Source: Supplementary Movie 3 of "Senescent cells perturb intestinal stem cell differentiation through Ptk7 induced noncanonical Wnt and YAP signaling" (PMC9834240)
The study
The authors grow mouse small-intestinal (jejunum) organoids, expose them to medium from quiescent or senescent fibroblasts or to recombinant Wnt proteins, and examine organoid shape, cell types and signalling.

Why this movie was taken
It is part of the live calcium imaging of organoids, filmed about 50 min after adding Wnt5a; a companion movie shows an organoid before Wnt5a. Lgr5-CreERT2, switched on with 4-OHT, drives expression in Lgr5+ intestinal stem cells and their progeny. Green is GCaMP6f, a calcium sensor that brightens when cytosolic calcium rises; red is tdTomato, a fluorescent protein that does not report calcium; overlap looks yellow. Single panel, spinning-disc confocal z-stacks, with projections used for analysis. The printed clock (apparently min:s) runs from 00:00 to 09:48 over 50 frames, about 12 s apart (the methods say 10 s). The clock counts from the start of this recording, not from Wnt5a addition. Scale bar 40 µm.

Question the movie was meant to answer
How does cytosolic calcium behave over time, and in which cells, in an organoid exposed to Wnt5a?

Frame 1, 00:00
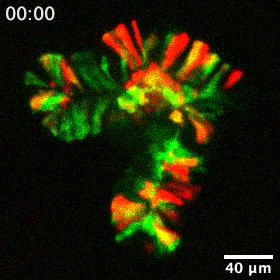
This mouse jejunal organoid is a closed, one-cell-thick epithelium whose buds act as miniature crypts. In such organoids, Lgr5+ stem cells sit among Paneth cells at the bud tips, and their daughters differentiate toward the central, villus-like region. Here, tall columnar cells fan out in at least two or three lobes, with their narrow apical ends converging inward and their broad bases facing outward. The rounded, bright bodies at the centre of the upper lobe are probably cells seen end-on or shed into the lumen.

Because Cre acts in Lgr5+ cells and is inherited, the labelled cells are stem cells or their progeny, and label alone cannot separate the two. Labelling is patchy: some cells show mainly tdTomato, others mainly GCaMP6f, and some both. A cell with only tdTomato may have low calcium or little sensor.

In other systems, Wnt5a can act through Frizzled and Ror receptors, and in some cells this activates phospholipase C, so that IP3 releases calcium from the ER. The recording asks whether these cells show calcium transients, and where. About 50 minutes into Wnt5a exposure, GCaMP6f is bright in clusters in the lower lobe and near the upper centre, and dimmer in the left lobe's cells. One frame cannot tell high calcium from high sensor expression, so this is only the baseline.

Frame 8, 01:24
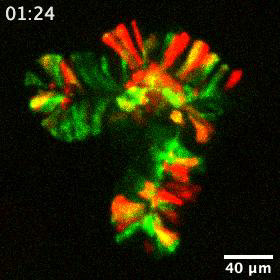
A single labelled cell at the outer end of the left lobe raises its cytosolic calcium, while most of the epithelium holds steady. At the start this cell showed mainly tdTomato with some GCaMP6f. The sensor signal is flat to 00:48, edges up at 01:00, is almost at its peak by 01:12 and stays there at 01:24, about 50% above its start and throughout the wide basal part of the cell. Sensor expression could not change that much in seconds, and tdTomato and the cell outline hold, so a calcium rise is more likely than new protein or a focus shift.

The rise does not visibly spread to neighbours. The GCaMP6f-bright cell beside it shows at most a slight brightening from 01:00, too small to call a response, so there is no sign of a wave passing through the sheet. Release from the ER through IP3 receptors, perhaps with calcium entry, is a plausible source, but the movie cannot show whether Wnt5a triggered it. If this lobe is a crypt bud, the cell lies where stem cells usually sit, though its identity is unproven. Later frames must show whether calcium falls again, as in a transient. The bright clusters in the lower lobe and upper centre stay nearly constant, so their brightness is not brief spiking on this timescale.

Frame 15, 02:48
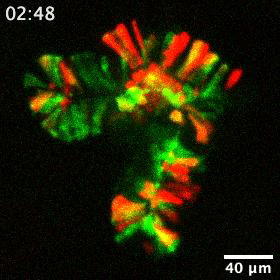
The outer cell of the left lobe clears its calcium, so its earlier rise was a true transient. GCaMP6f is back near its starting level at 01:36, one sampling step after the 01:24 high point, and the cell shows mainly tdTomato through 02:48. Calcium therefore climbed over about 24 s and fell within about 12 s. SERCA pumps returning calcium to the ER, with export across the plasma membrane, probably do this.

Other cells now flash on their own. At 01:36 a slender cell on the far side of the upper region brightens for one frame; at 02:24 a small spot near the inner ends of the lower lobe's cells does so, with a weaker repeat at 02:48; and at 02:36 a cell in the lower wall of the left lobe brightens at its inner end, with only a faint remainder at 02:48. Each is confined to part of one cell or little more, lasts about one sampling step, and leaves tdTomato unchanged. These look like local releases that do not ignite the tissue, often starting near the lumen. They are scattered over three regions, with no front between them, so independent signalling is likelier than a spreading wave. The recording of what appears to be the same organoid before Wnt5a contains similar brief flashes, so such events cannot be assigned to Wnt5a.

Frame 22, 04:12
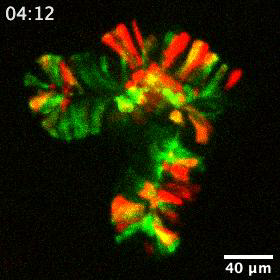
The epithelium keeps sparking rather than falling quiet: single cells give brief calcium flashes in two lobes, each about one sampling step long. A slender GCaMP6f-labelled cell at the outer end of the left lobe brightens at its inner end at 03:00 and again at 04:12. A cell in the upper wall of that lobe does so at 03:24, a cell in the lower wall at 03:36, and the inner end of a cell in the lower lobe, the strongest of these, doubles its signal at 04:00. All are back near rest in the next frame, with tdTomato unchanged, which argues against a focus shift.

Nearly all of these flashes sit at the narrow inner ends of the cells, facing the lumen. In pancreatic acinar cells, another polarized epithelium, apical calcium stores gated by IP3 receptors produce apical signals (PMC3504040), so a similar store here is a reasonable guess. Because the signal seldom fills the cell and does not reach neighbours, most releases probably stay below the level needed to spread.

The weak 02:36 response in the lower wall has not persisted. The outer cell that fired at 01:24 stays silent, but the slender cell's two flashes, 72 s apart, show that a cell can fire repeatedly. Events briefer than the roughly 12 s sampling could be missed.

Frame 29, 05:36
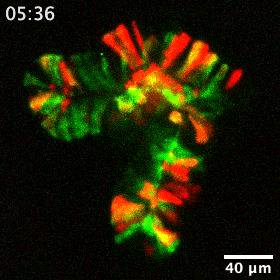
Single cells go on giving brief calcium flashes in all three regions. At 04:36 a cell on the side of the upper region nearest the lower lobe doubles its sensor signal along a curved part of its body and is back at rest in the next frame. At 04:48 a cell in the upper wall of the left lobe, next to a mainly tdTomato cell, brightens by about a quarter along most of its length and is at its starting level again by 05:00. This one fills the cell, unlike most earlier flashes, yet its neighbours do not follow, and the adjacent tdTomato signal and outlines hold, which argues against a focus shift. Around 04:48 to 05:00 weaker flickers appear near the inner ends of lower-lobe cells, where a stronger flash occurred at 04:00. A short burst of ER release, quickly cleared by pumps, would fit all of them.

The slender cell at the outer end of the left lobe flashes weakly a third time at 05:12, about a minute after its last, so this one cell fires roughly once a minute, with shrinking amplitude; three events are too few to call it a rhythm. The outer cell that fired at 01:24 has not fired again, and the brightest clusters are steady. Activity is thus sporadic, in different single cells, without a visible wave.

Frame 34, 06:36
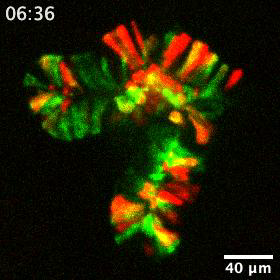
Calcium signalling now strengthens in the lower lobe, after about a minute in which the organoid showed only one faint flash, at 06:24, at the inner end of a cell in the left lobe's lower wall, where flashes also occurred at 02:36 and 03:36. Between 06:24 and 06:36, GCaMP6f nearly doubles in a compact patch in the lobe's upper part, just below its sensor-bright cluster and next to the spot that flashed alone at 02:24. In the same step, the lower edge of that cluster brightens, and a narrow region farther down, near the inner ends of the columnar cells, also gains signal. The surrounding tdTomato cells hold their shape and place, so a calcium rise is likelier than a focus shift, though it rests on one frame.

Unlike the isolated flashes before, this event involves several cells within one sampling step. Rapid spread through gap junctions, a shared extracellular signal such as ATP, or coincidence could explain it; 12 s sampling cannot show the order. Later frames must show whether it decays or spreads. The left lobe shows no new response at 06:36, so this event is still local.

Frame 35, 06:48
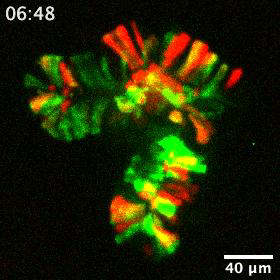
The lower lobe now mounts a coordinated calcium rise across several cells, by far the strongest response so far, confirming that the change at 06:36 was real. Within 12 s, GCaMP6f rises steeply through the whole cluster at the top of the lobe, of which only the lower edge had brightened before, and in cells on the opposite wall and farther down, over about 65 µm. tdTomato cells move by less than 1 µm, which argues against a focus shift.

One early responder had raised its signal mainly near its inner end at 06:36, with little change at its base; now it is bright throughout. This suggests calcium rises apically first and spreads basally. The many earlier flashes confined to inner ends fit this, as does the apical release known from pancreatic acinar cells (PMC3504040).

Near-simultaneous firing makes coincidence unlikely. Gap-junctional IP3 or calcium, or an extracellular nucleotide, could recruit neighbours; in rotavirus-infected epithelial cells, released ADP acting on P2Y1 receptors carries calcium waves that need IP3 receptors (PMC10790754). The sampling hides the path here. Several intervening tdTomato cells barely change, perhaps because they carry little sensor. The left lobe and the lowest cells of this lobe stay near rest, but one small spot beside the upper centre brightens too, so the response may already be reaching beyond the lobe. Its link to Wnt5a remains unproven.

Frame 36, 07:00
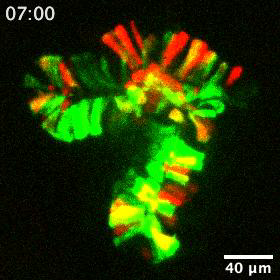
The calcium rise is no longer regional. Within 12 s it reaches the lower part of the lower lobe, the lower wall of the left lobe, cells on the side of the upper region nearest the lower lobe, and, more weakly, cells near the upper centre. In the left lobe, several adjacent columnar cells that were dim at 06:48 now fill with GCaMP6f signal from apex to base. The cells that flashed alone at 01:36 and 04:36 in the upper region fire again here, so cells capable of local release also join the wave. This order suggests spread from the lower lobe.

The left lobe's responding cells lie about 30 to 80 µm from the nearest cells active at 06:48, so one signal spreading from there would have travelled several micrometres per second. Extracellular ATP or ADP is a plausible carrier; relay through weakly labelled or out-of-plane cells near the centre, where signal also rises, is another. The far wall, the outer cell and most tdTomato-rich upper cells barely change.

The tissue also moves: cells at the tip of the lower lobe are about 3 µm farther from the organoid's body than at 06:24, and those on the facing side of the upper region shift slightly the other way, while the top of the lobe stays put. The jump is far larger than earlier drift, so the epithelium probably deforms as calcium rises. Near-maximal sensor brightness hides true peaks, and why this began minutes into the recording remains unknown.

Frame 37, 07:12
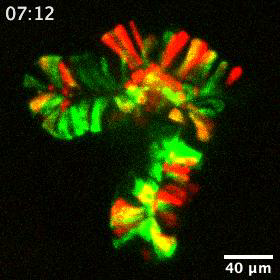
The epithelium is now clearing the calcium, and the response has stopped spreading. The cells on the side of the upper region, which fired by 07:00, have lost about three-quarters of their rise, with a remainder still visible. In the left lobe's lower wall, GCaMP6f falls about halfway, and dark gaps again separate the cells. In the lower lobe, tdTomato again dominates in several cells below the top cluster, while that cluster and the lowest cells remain bright.

Recovery thus differs between cells, perhaps through differences in IP3, pump activity or peak height. The broad outer-wall cell loses sensor signal mostly at its outer side and keeps it toward its inner end, so calcium may linger apically, although overlapping cells could mimic this.

The tissue movement continues as calcium falls: the lower lobe's tip reaches almost 4 µm from its place before the pulse, and a tdTomato cell on the facing side of the upper region is displaced about 2 µm the opposite way. Movement thus peaks one sampling step after the calcium, the order expected if calcium drives it, for example through contraction or fluid secretion; neither is reported here. The far wall of the left lobe and most tdTomato-rich upper cells were not recruited. A spreading signal such as ATP may have been diluted or degraded, but that is a guess.

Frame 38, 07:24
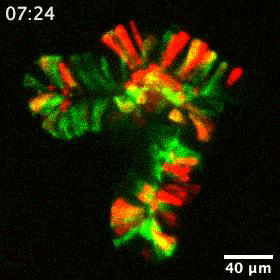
The epithelium has cleared most of its calcium, and no new cell is recruited, so the multicellular response is a single transient that is now ending. The columnar cells in the left lobe's lower wall lose the rest of their raised GCaMP6f signal together within 12 s and are back near their earlier dim level, about 24 s after they fired. The responders in the upper region are also at rest. In the lower lobe, the top cluster falls slightly below its level before the pulse, and tdTomato again dominates the cell in the middle of the lobe and the broad outer-wall cell.

The lowest cells lag slightly: followed as they move, they keep a small part of their rise. They were recruited by 07:00, as the left-lobe cells were, so late recruitment alone does not obviously explain it; longer IP3 production, continued entry or slower pumping could.

The displaced tissue has begun to return, but slowly: the lower lobe's tip is still about 3 µm from its earlier place although most of its calcium is gone. Movement that outlasts the calcium would fit slow relaxation of contracted cells, or of a lumen briefly filled by secretion, since calcium-activated chloride channels can drive intestinal fluid secretion (PMC6802608). No cell is seen to be shed.

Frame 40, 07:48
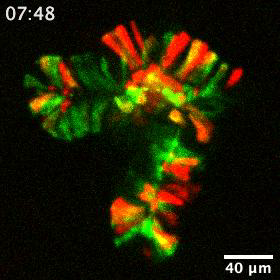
The organoid has finished clearing the pulse, and no cell fires anew. Followed as they move, even the lowest cells, which lagged before, are back at or near their earlier GCaMP6f level by 07:36. Extra brightness at the outer edge of the lowest cells mainly reflects tissue that is still displaced outward, not calcium lingering there, so there is no clear slow tail of recovery. The inner part of the lowest group stays bright, as it was before the pulse, so high sensor expression or resting calcium explains it better than lingering release.

The top cluster of the lower lobe and the left lobe's lower wall instead dip roughly 7 to 9% below their brightness before the pulse, while regions that did not fire show no dip and tdTomato in the top cluster is steady. Pumps still working hard while partly emptied stores refill could briefly pull calcium under its resting level, though the dip is small and slight movement could contribute.

The tissue relaxes more slowly than calcium: the lower lobe's tip is still about 2 µm out, down from almost 4 µm. The far wall of the left lobe and the upper cells remain quiet, so the pulse has not set off a second wave within this interval.

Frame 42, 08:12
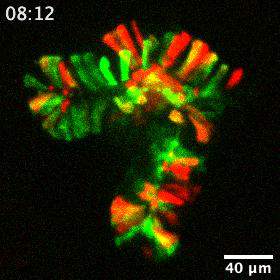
A second multicellular calcium response begins, in the wall that the first one missed. This wall, running from the upper side of the left lobe into the upper region, is still quiet at 08:00. By 08:12 three slender columnar cells fill with GCaMP6f signal from apex to base, and several cells farther along the left lobe brighten more weakly, over a span of roughly 75 µm. Tissue here moves by less than 0.5 µm, so a calcium rise is likelier than a focus shift.

These cells clearly carry working sensor, so their silence during the earlier pulse was real: the signal probably failed to reach or activate them. One of them had flashed at its inner end at 03:24, without spreading. The lower lobe and the left lobe's opposite wall stay near rest, so this looks more like a new local focus than the old wave continuing, though a delayed hidden relay is possible. The response weakens toward the left lobe, which could reflect spread from the brightest cells through gap junctions or ATP, or simply unequal sensor levels; one frame cannot show the order.

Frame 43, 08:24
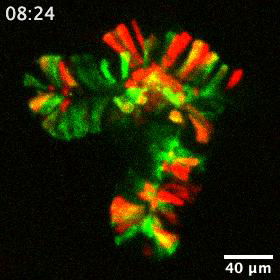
The second multicellular response is already fading, so it too is a brief calcium pulse, and it recruits no new cells. The weaker responders toward the left lobe are near their earlier dim level within 12 s, and the slender cell deepest in the upper region has lost most of its rise. Because they were quiet at 08:00, most of these transients lasted under about 24 s.

The two brightest cells between them recover more slowly. One has lost about half its rise, and its signal shrinks to a thin strip that fades most around the broad base. Its neighbour, beside the tdTomato-rich cells, still holds most of its signal. Higher peaks or longer IP3 production could explain the lag, though high sensor expression would also keep a cell bright. Basal loss again hints at slower apical clearance, but near-maximal brightness at 08:12 may have exaggerated the cell's width.

The tdTomato-rich cells beside the responders are now displaced about 1 µm outward, roughly twice as far as at 08:12, while the tissue at the upper centre barely moves. As in the first pulse, the epithelium shifts locally and its displacement is larger one step after the calcium peak, which strengthens the idea that calcium drives the movement. The left lobe's opposite wall and the lower lobe stay near rest, so this pulse remains local.

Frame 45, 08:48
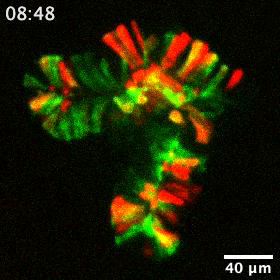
The last two responders in the upper wall clear their calcium, ending the second pulse. Both slender cells still held bright GCaMP6f at 08:24, but by 08:36 they are dim along their whole length and close to rest, which they reach by 08:48. Since they were quiet at 08:00, their transients lasted about 36 s or less. Their low resting signal rules out high sensor expression as the reason they lagged; more release, longer IP3 production or slower pumping remain possible. Neither cell keeps a distinct apical signal, so they add no support for slower apical clearance.

As the cell beside the tdTomato-rich group dims, tdTomato reappears where its outer part looked mixed, probably because a labelled neighbour overlaps it.

The tdTomato-rich cells here slide back, from about 1 µm of displacement to about half that, more slowly than calcium falls, as in the lower lobe. The lower lobe and the left lobe's opposite wall stay near rest and have climbed back from the slight dip that followed their own pulse, so the second pulse remained local.

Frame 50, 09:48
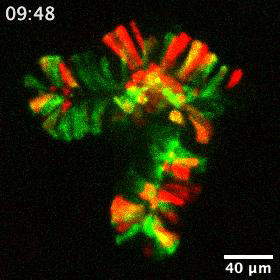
The organoid ends the recording quiet. No cell fires clearly from 08:48 to 09:48, and GCaMP6f flickers only slightly. The two multicellular pulses began about 1.5 minutes apart, and a similar time has now passed since the second without a third. This gives no sign of a regular rhythm, though two pulses are few to judge from. Refilling stores, desensitized receptors or simply the lack of a new trigger could each explain the silence.

The lower lobe's top cluster and the inner part of its lowest group are bright, as they were before the pulses. That favours high sensor expression or raised resting calcium over slowly clearing release. The lower lobe's tip has crept back to within about half a micrometre of its place before the first pulse, so the displacement was a reversible deformation rather than lasting drift.

Over the whole movie, calcium signalling is sporadic: a dozen or more brief flashes in single cells, mostly at their inner ends, and two brief group responses accompanied by small, reversible movements. The equally long recording of what appears to be the same organoid before Wnt5a shows flashes too, and one small synchronous event in a few neighbouring cells of the left lobe's tip, but no pulse that crosses lobes. That fits stronger coupling or recruitment after Wnt5a, yet one organoid without a vehicle control cannot prove it, and the label cannot show whether stem cells or their progeny fired.

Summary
This organoid is a one-cell-thick epithelium in which labelled Lgr5+ stem cells and/or their progeny mostly keep calcium low, then briefly raise it. Up to 06:24, single cells flashed about twice a minute, scattered over all three regions. Most flashes lasted one 12 s sampling step and sat at the cell's inner, lumen-facing end; the outer left-lobe cell's rise at 01:00–01:24 lasted longer and filled its base. From 06:36 a group response began in the lower lobe, and by 07:00 GCaMP6f had risen through much of that lobe, in the left lobe's lower wall and on the facing side of the upper region. Most cells were back near rest by 07:24 and the lowest by about 07:36. A separate pulse at 08:12 filled three slender cells of the wall missed earlier, with weaker responses alongside, and was nearly over by 08:36. The epithelium then stayed quiet. Both pulses came with small, reversible tissue movements. Release from the ER through IP3 receptors, relayed by gap junctions or nucleotides such as ATP and cleared by pumps, would fit, but none of these was tested here.

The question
The movie answers partly. About 50 minutes after Wnt5a addition, cytosolic calcium is neither sustained nor regularly oscillating. It rises in brief flashes of single cells (at most one cell, at the left lobe's outer end, repeated about once a minute: 03:00, 04:12, 05:12) and in two group pulses (06:36–07:24 and 08:12–08:36). Responders lie in all three regions, and many tdTomato-rich cells show little change. The companion recording, apparently of the same organoid before Wnt5a, has brief flashes as well, about one a minute, and one small event in a few neighbouring cells, but no pulse crossing lobes. Single flashes are therefore not specific to Wnt5a, while the large pulses were seen only after it. One organoid without a vehicle control, and two pulses in ten minutes, cannot show that Wnt5a caused them. The label includes stem cells and progeny, so the movie cannot say which type fired, and dim cells may lack sensor.

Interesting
First, the two group pulses used largely different cells: the wall silent at 07:00 fired at 08:12, although one of its cells had flashed alone at 03:24. This suggests signalling territories, perhaps set by receptors, coupling or recent activity. The partition is clear, its cause unknown. Faster imaging with gap-junction blockers, with apyrase to degrade ATP and ADP, or with a P2Y1 blocker, since ADP and P2Y1 carry calcium waves in rotavirus-infected cells (PMC10790754), would test it.

Second, tissue movement follows calcium. The lower lobe's tip moved almost 4 µm away from the organoid's body, peaking at 07:12, one step after the 07:00 calcium peak, and took minutes to return; cells beside the second pulse moved about 1 µm outward at 08:24. In the recording before Wnt5a, comparable parts moved no more than about 0.2 µm between frames. I am fairly confident of the movement and its order, but not of the cause: contraction, or fluid secretion through calcium-activated channels. Tracking tdTomato in 3D with myosin or chloride-channel inhibitors could tell.

Third, most single flashes stayed at the inner ends of cells, and in the first pulse one cell brightened there before its base. This suggests apical release that usually fails to spread and sometimes recruits the whole cell and its neighbours. Confidence is moderate, because cells overlap in these images. Imaging at about one frame per second, then staining the same cells for IP3 receptors and lineage markers, would help.

